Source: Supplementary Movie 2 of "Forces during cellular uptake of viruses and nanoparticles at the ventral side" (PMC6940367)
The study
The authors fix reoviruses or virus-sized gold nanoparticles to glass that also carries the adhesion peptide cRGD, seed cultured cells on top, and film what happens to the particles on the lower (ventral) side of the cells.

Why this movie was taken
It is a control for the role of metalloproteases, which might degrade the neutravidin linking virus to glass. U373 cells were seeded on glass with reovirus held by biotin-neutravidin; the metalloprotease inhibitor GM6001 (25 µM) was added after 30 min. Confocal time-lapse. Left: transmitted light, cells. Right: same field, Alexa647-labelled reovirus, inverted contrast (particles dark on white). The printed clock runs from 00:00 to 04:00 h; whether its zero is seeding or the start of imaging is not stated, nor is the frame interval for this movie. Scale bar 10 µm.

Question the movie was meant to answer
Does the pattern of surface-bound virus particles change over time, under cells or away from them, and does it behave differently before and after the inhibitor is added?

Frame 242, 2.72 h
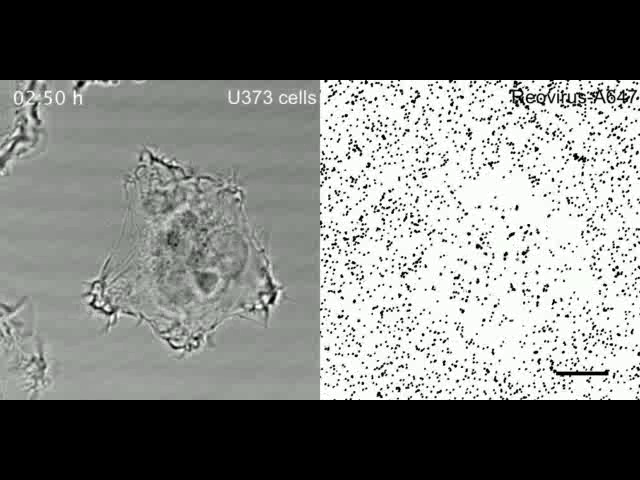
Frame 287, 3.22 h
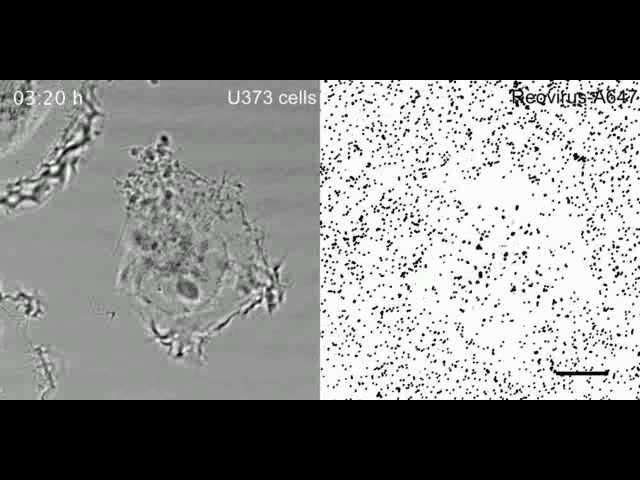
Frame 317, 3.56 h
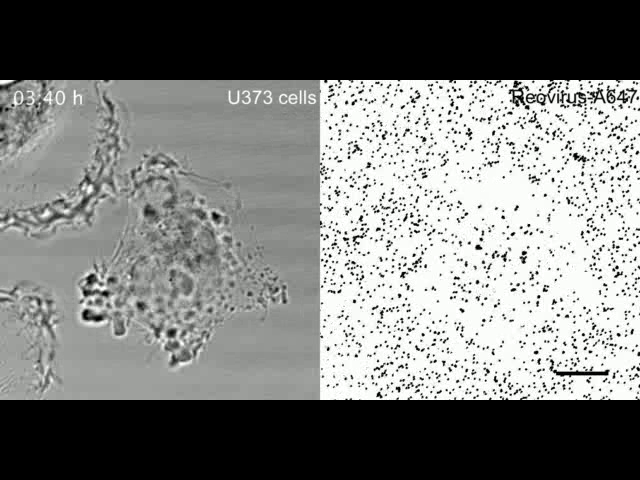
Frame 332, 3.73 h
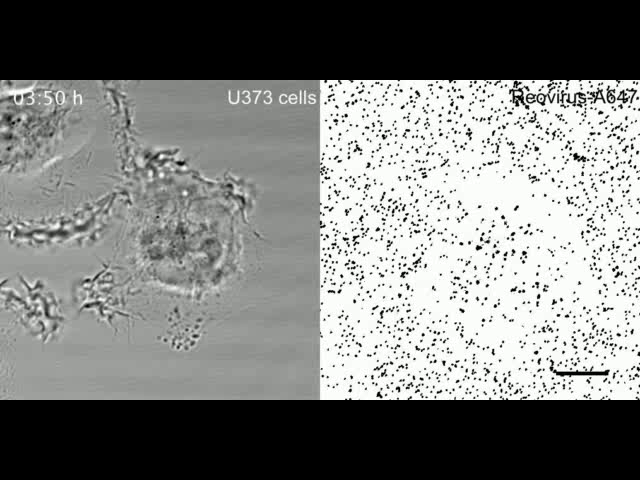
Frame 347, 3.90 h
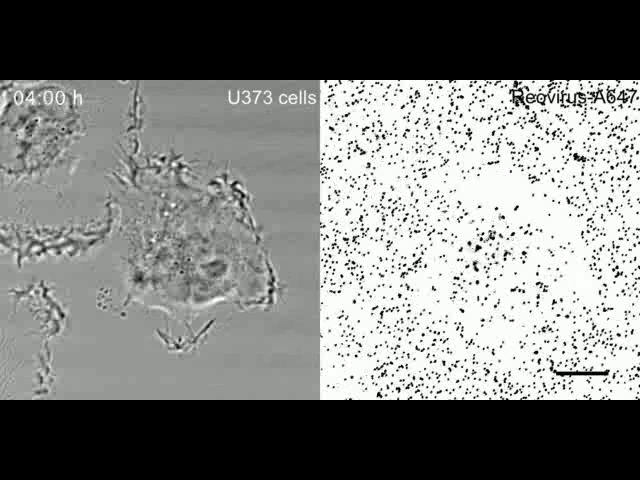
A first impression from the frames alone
The cell rebuilds corners where only spikes, beads or threads were left on the glass. Seen: at 02:40 a small spiky remnant stands clear of the body at the lower right, and by 02:50 a full corner occupies that place. The lower-left corner is a bead patch on a thread at 03:10, almost nothing at 03:20 and a robust spiky corner at 03:30. The bottom tip is a bead patch at 03:50 and a V of spikes at 04:00. Three separate sites therefore share a withdraw-and-return sequence. Known: retraction fibres held by integrins can guide respreading in other cells. Inference: surviving adhesions, or membrane too thin to see, may keep a positional memory that lets the cell sample the same anchors repeatedly. With ten-minute images, the continuity between remnant and new corner is not observed, and a polygonal cell might return to similar places by chance.

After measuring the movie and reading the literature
Cell corners withdraw and return nearby
In one filmed brain-tumour cell, three corners pulled in and came back within a few micrometres of the same place, seven times in all, and in four of the seven a scrap was visible on the glass just before; whether the scraps guide the return was not tested.

What cannot be tested comes first. The claim that leftover adhesions guide the return needs an adhesion or membrane label, faster filming, ablation and more cells. The files hold one U373 cell, in transmitted light, every ten minutes. Cause is therefore untested.

What is seen is real. The film is 24 separate images, and the virus field does not shift, so places on the glass can be compared. At three corners the image texture falls to or near background and recovers. I scored seven such events by hand: lower left two, lower right two, bottom three, including an early thirty-minute absence the reader did not list. The corner returns 0.7-4.5 um from its former tip, closer than a null limited to the same search windows (p = 0.008 for seven, 0.016 for the three cited). The events are few, dependent and chosen after viewing. An automatic search at every angle found six withdrawals and called four returned; of the two failures one was masked by the neighbouring cell and one came back slightly shorter.

Several results go against a memory. A separate remnant is visible just before the return in four of seven events; in three it is not. The returns are looser than the normal jitter of standing corners, 17 against 7.8 px. A cell that merely refills the middle of an empty side fits equally well, and my attempts to separate that from fixed sites were split or unreliable. Two time points are refocused, a lamella at 03:30 is almost invisible, and compression smooths faint membrane, so some corners may never have left.

Of five other movies, one helps, weakly. In a HeLa cell two of two isolated tufts have corners close by five minutes later, but only one lies near an earlier corner, neither was a clear remnant, and later fibres were not refilled in the ten minutes left. Four movies lack the behaviour.

The source paper counts virus removal. The text, Figs 2 and 3, Supplementary Fig. 5, which shows this experiment, the review file and the movie descriptions do not mention it. The mechanism is already published: cells respread over their own retraction fibres and rebuild focal adhesions on the leftover integrin scaffold (PMC10920918). Related memory is known after mitosis (PMC7614879), whereas fibre tips slide in chemically detached interphase cells (PMC10165398).

What is left as new is narrow: repeated cycling at three corners of one cell. Re-use of leftover contacts is the likeliest reading, at about 45%, and unproven.

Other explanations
(1) Shape persistence, about 30%: a polygonal cell refills the middle of an empty side. With typical neighbour angles, a mid-gap rule with 9 deg scatter reproduces the data (p = 0.50). With detected neighbours only 2 events could be scored; the mid-gap missed both, by 27 and about 20 deg, but the detector missed the bottom corner at 02:50, and with that corner included the lower-right mid-gap is within about 5 deg. Tips relative to the dark nuclear body: 1 of 2 events fixed better to the glass (3.6 versus 20 px), 1 of 2 better to the body (11 versus 19 px; nuclear positions read by hand). Not excluded. (2) The corner never withdrew; focus, thin membrane and compression hid it, about 20%, likely for some events. For: refocused 02:30 and 03:40, near-invisible lamella at 03:30, flattened gaps. Against: at 03:10, 03:20, 03:50 and 04:00 other edges are sharp and the visible edge runs inside the corner. (3) Patches are new protrusions, not remnants, about 5% as the main cause: the HeLa tufts show that an isolated tuft can appear in advance of a corner. (4) Stage drift or splicing: excluded. (5) GM6001 effect: untestable, one cell and three images before drug.

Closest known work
Nearest: PMC10920918 (opened): migrating cells leave beta5-integrin retraction fibres without paxillin, respread across them (example at 30 min) and recruit paxillin onto the old scaffold; quantified over 15 adhesions; the authors say this likely makes respreading over a previously occupied area efficient. Same: interphase respreading over a remnant, similar timescale. Left as new: only repeated cycling at three sites in one U373 cell on cRGD glass, without any adhesion label. PMC7614879 (opened): retraction fibres and adhesions as memory guiding daughter cells back to the mother's footprint, after mitosis. PMC10165398 (opened): Accutase-rounded interphase cells leave fibres whose tips slide; a caution. PMC4167701 (opened): lamellipodia cycle over filopodial adhesions, about 38 s and 1.3 um, much faster and smaller. PMC8942371 (abstract only): Rac1/RhoA in protrusion-retraction cycles.

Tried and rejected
Drift or splice: excluded. Whole-sector null (p near 0): too generous, replaced by the window-limited null. Automated all-angle search: 4 of 6 returns, its p value circular and discarded. Mid-gap test with detected neighbours: 2 events, unreliable because a corner was missed. Virus signal as a contact record: dark pixels fall gradually at lower left (122 to 79) and lower right (89 to 66), little at bottom (45 to 36), versus 127 to 19 at an upper under-cell region; no step at withdrawals, so uninformative. Automatic tips at lower left at 03:50-04:00 merged with the neighbouring cell and were discarded. ROCK-inhibitor movie: the cell was round before drug and made no stable corners, so not a test. Searches in checks found nothing closer.

